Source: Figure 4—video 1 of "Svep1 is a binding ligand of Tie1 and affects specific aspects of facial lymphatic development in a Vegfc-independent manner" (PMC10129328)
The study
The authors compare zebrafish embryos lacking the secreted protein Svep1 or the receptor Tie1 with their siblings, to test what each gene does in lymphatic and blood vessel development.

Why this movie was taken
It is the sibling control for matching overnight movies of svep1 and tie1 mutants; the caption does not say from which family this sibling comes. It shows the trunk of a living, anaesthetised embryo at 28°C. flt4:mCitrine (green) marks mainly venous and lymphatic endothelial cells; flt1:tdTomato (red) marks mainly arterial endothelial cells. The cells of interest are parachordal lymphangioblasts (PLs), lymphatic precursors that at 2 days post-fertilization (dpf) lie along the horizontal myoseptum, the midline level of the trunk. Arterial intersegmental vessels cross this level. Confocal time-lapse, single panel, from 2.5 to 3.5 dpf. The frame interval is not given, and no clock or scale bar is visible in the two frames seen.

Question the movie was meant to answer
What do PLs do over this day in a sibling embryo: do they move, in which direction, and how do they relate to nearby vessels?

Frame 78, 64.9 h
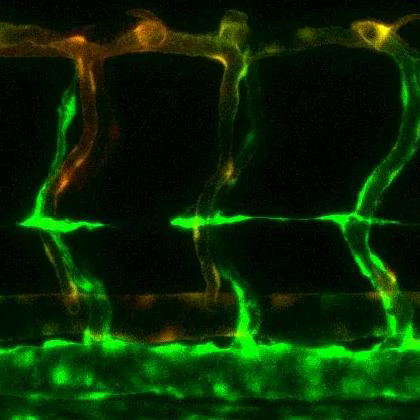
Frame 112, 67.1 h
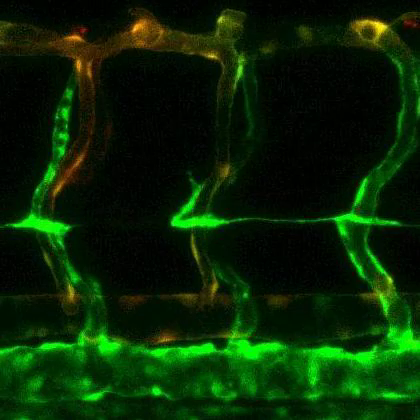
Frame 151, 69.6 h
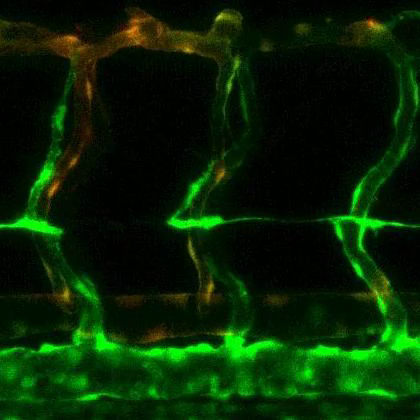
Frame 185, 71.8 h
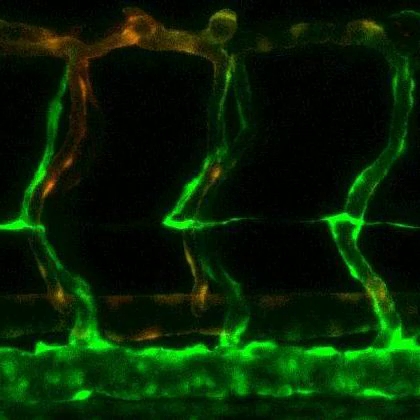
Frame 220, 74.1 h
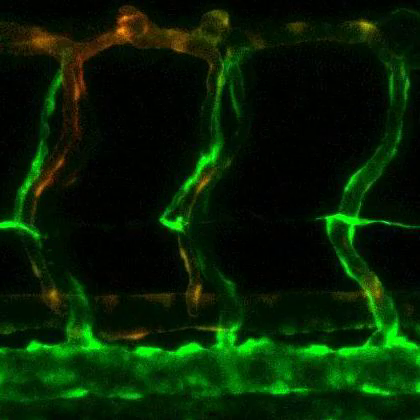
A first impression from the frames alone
A bright flt1/flt4 double-positive ring at the top of the venous vessel collapses and vanishes. Frames: a bright double-positive ring stands at this junction from the start. It is open until about 68.2 h, is a solid bright wedge at 68.9 h, and is reduced to weak signal at 69.6 h, without recovering. The notes never follow it. Inference: an arterial-derived cell or short side branch at the top of a vessel that has become venous may be pruned, its lumen collapsing before the signal goes. A cell dividing, blood flow changing, or a shift in focus could look similar. If real, it is a discrete step in venous conversion that happens many hours after the vessel is already flt4-rich.

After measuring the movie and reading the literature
A vessel-lining cell dies where two vessels meet
In one sibling zebrafish embryo, a bright cell carrying both artery and vein markers, sitting where a vein-connected trunk vessel meets the dorsal vessel, shrinks, breaks into pieces and largely disappears within about an hour, while the vessel junction keeps its outline.

Where the third, vein-connected intersegmental vessel of this sibling embryo joins the dorsal vessel sits a very bright cell body that carries both the arterial (flt1) and the venous/lymphatic (flt4) reporter. Early on it is large and meshed; from about frame 57 it has one round dark centre and looks like a ring. The first reader saw the ring close and vanish. That is right, and full time resolution adds the decisive steps.

There are 88 real time points, 16-17 minutes apart. The ring is open at frame 134, a saturated wedge at 138, a clump at 142, separate red and yellow bodies at 147, one red dot at 151 and dim haze at 155. Its arm along the neighbouring loop breaks up at the same time. Red signal above background falls about 80%, in a wider window as well. A similar ring nearby and the same vessel lower down keep brightness and sharpness, and drift is under 2 pixels. A dividing cell in the same movie rounds, brightens and re-spreads without losing signal.

Shrinkage, fragmentation and loss are the usual picture of apoptosis, about 85% likely here. No death or nuclear marker, focal plane or flow tracer exists to test it. Two measurements qualify it: a dim double-positive cap stays at the site, and the dorsal vessel to the left is too dim to judge.

The proposed pruning is not supported. The vessel outline is unchanged at 3 of 3 columns across the junction, and the venous vessel below stays continuous. In the tie1 movie a dorsal strand really does regress, and its bright cell retracts and survives, which is a different picture.

The guess of an arterial-derived cell is plausible but untested. Venous cells are known to push arterial cells up into the dorsal vessel (PMC6294260), just where this cell dies. The count is 1 of about 5 bright double-positive bodies here and 0 of about 12 in the two mutant movies, so no rule about venous conversion follows. A second, green-only cell in the same embryo also seems to fragment, so light damage is possible.

The source paper counts apoptosis only in lymphatic precursors. Figure 4A-B shows this body present, then gone, without comment; both Figure 4 supplements show only tracks. Endothelial death during pruning is established in fish eye and brain, and at the base of intersegmental vessels. In seven searches I found no report of death at this dorsal junction with the junction kept. It is a cleanly recorded single event: a modest new case of a known kind.

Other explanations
Pruning of a side branch with lumen collapse, as first proposed (about 8% as the primary event): the dark centre does close within one time point, but the junction's outline and the loop persist. For contrast, in the tie1 movie the lower of two dorsal strands between the first two ISVs thins and goes by about frames 155-172, and its bright cell retracts and survives to the end: a branch lost without fragmentation. A cell dying within a small branch hidden in projection is not excluded.
Cell division (under 2%): a green cell rounding at frame 104 brightens (pixels above 200: 180, 329, 58), re-spreads at the next time point and keeps its signal (159, 168, 158). The junction cell does not.
Focus or drift (under 2%): neighbours keep brightness and sharpness.
Bleaching (under 1%): the loss is local and stepwise.
Intact cell leaving (about 3%): pieces are seen and no intact cell leaves in the plane; movement out of the imaged depth is not testable.
Causes, all untested: phototoxicity during overnight imaging, altered flow, a phagocyte. A red granular body lies in the loop at right from about frame 104, before the death, and again at 168-190; no contact or uptake is shown.

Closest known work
Nearest, PMC6294260 (passages read): in venous ISVs, venous cells migrate up and displace arterial cells into the DLAV without trans-differentiation. Same vessel, stage and reporter logic; my search for 'apopto' and 'cell death' there matched no passage about dying cells.
PMC6737902 (passages read): regression of primary ISVs in ccbe1 morphants, with lumen collapse and cell death at the base of the ISV. Same vessel type and also death; differs in place (aortic base), treatment and loss of the connection.
PMC3795766 (passages read): 1-2 endothelial cells die, macrophage-independently, as an eye vessel is pruned. PMC6031709 (passages read): 8 of 55 brain prunings involve endothelial apoptosis with apoptotic bodies. Both: same kind of death, but the vessel is lost.
PMC8977097 (passages read): DLAV connections regress in svep1 mutants; no match for apoptosis. PMC8205915 (opened): no match. PMC4401649, PMC4401640 (openings only): pruning by rearrangement.
Left as new: a single death at the dorsal junction of a vein-connected ISV with the junction kept.

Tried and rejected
Threshold-and-fill hole measure failed to enclose the ring; replaced by rim-minus-centre depth, whose area output leaks at some frames. Red-only debris tracking was swamped by rising red background after about frame 207, so debris fate is not claimed. The step-loss detector found the event (0.65) but only sixth in its own movie, behind migrating or retracting green cells, and gave stronger scores to circulating cells and PL movement in the mutants; it is not used to claim absence, which rests on viewing. Vessel width from wall peaks was unstable near the image edge. Vessel extent in the late window merges with low background and is not used.

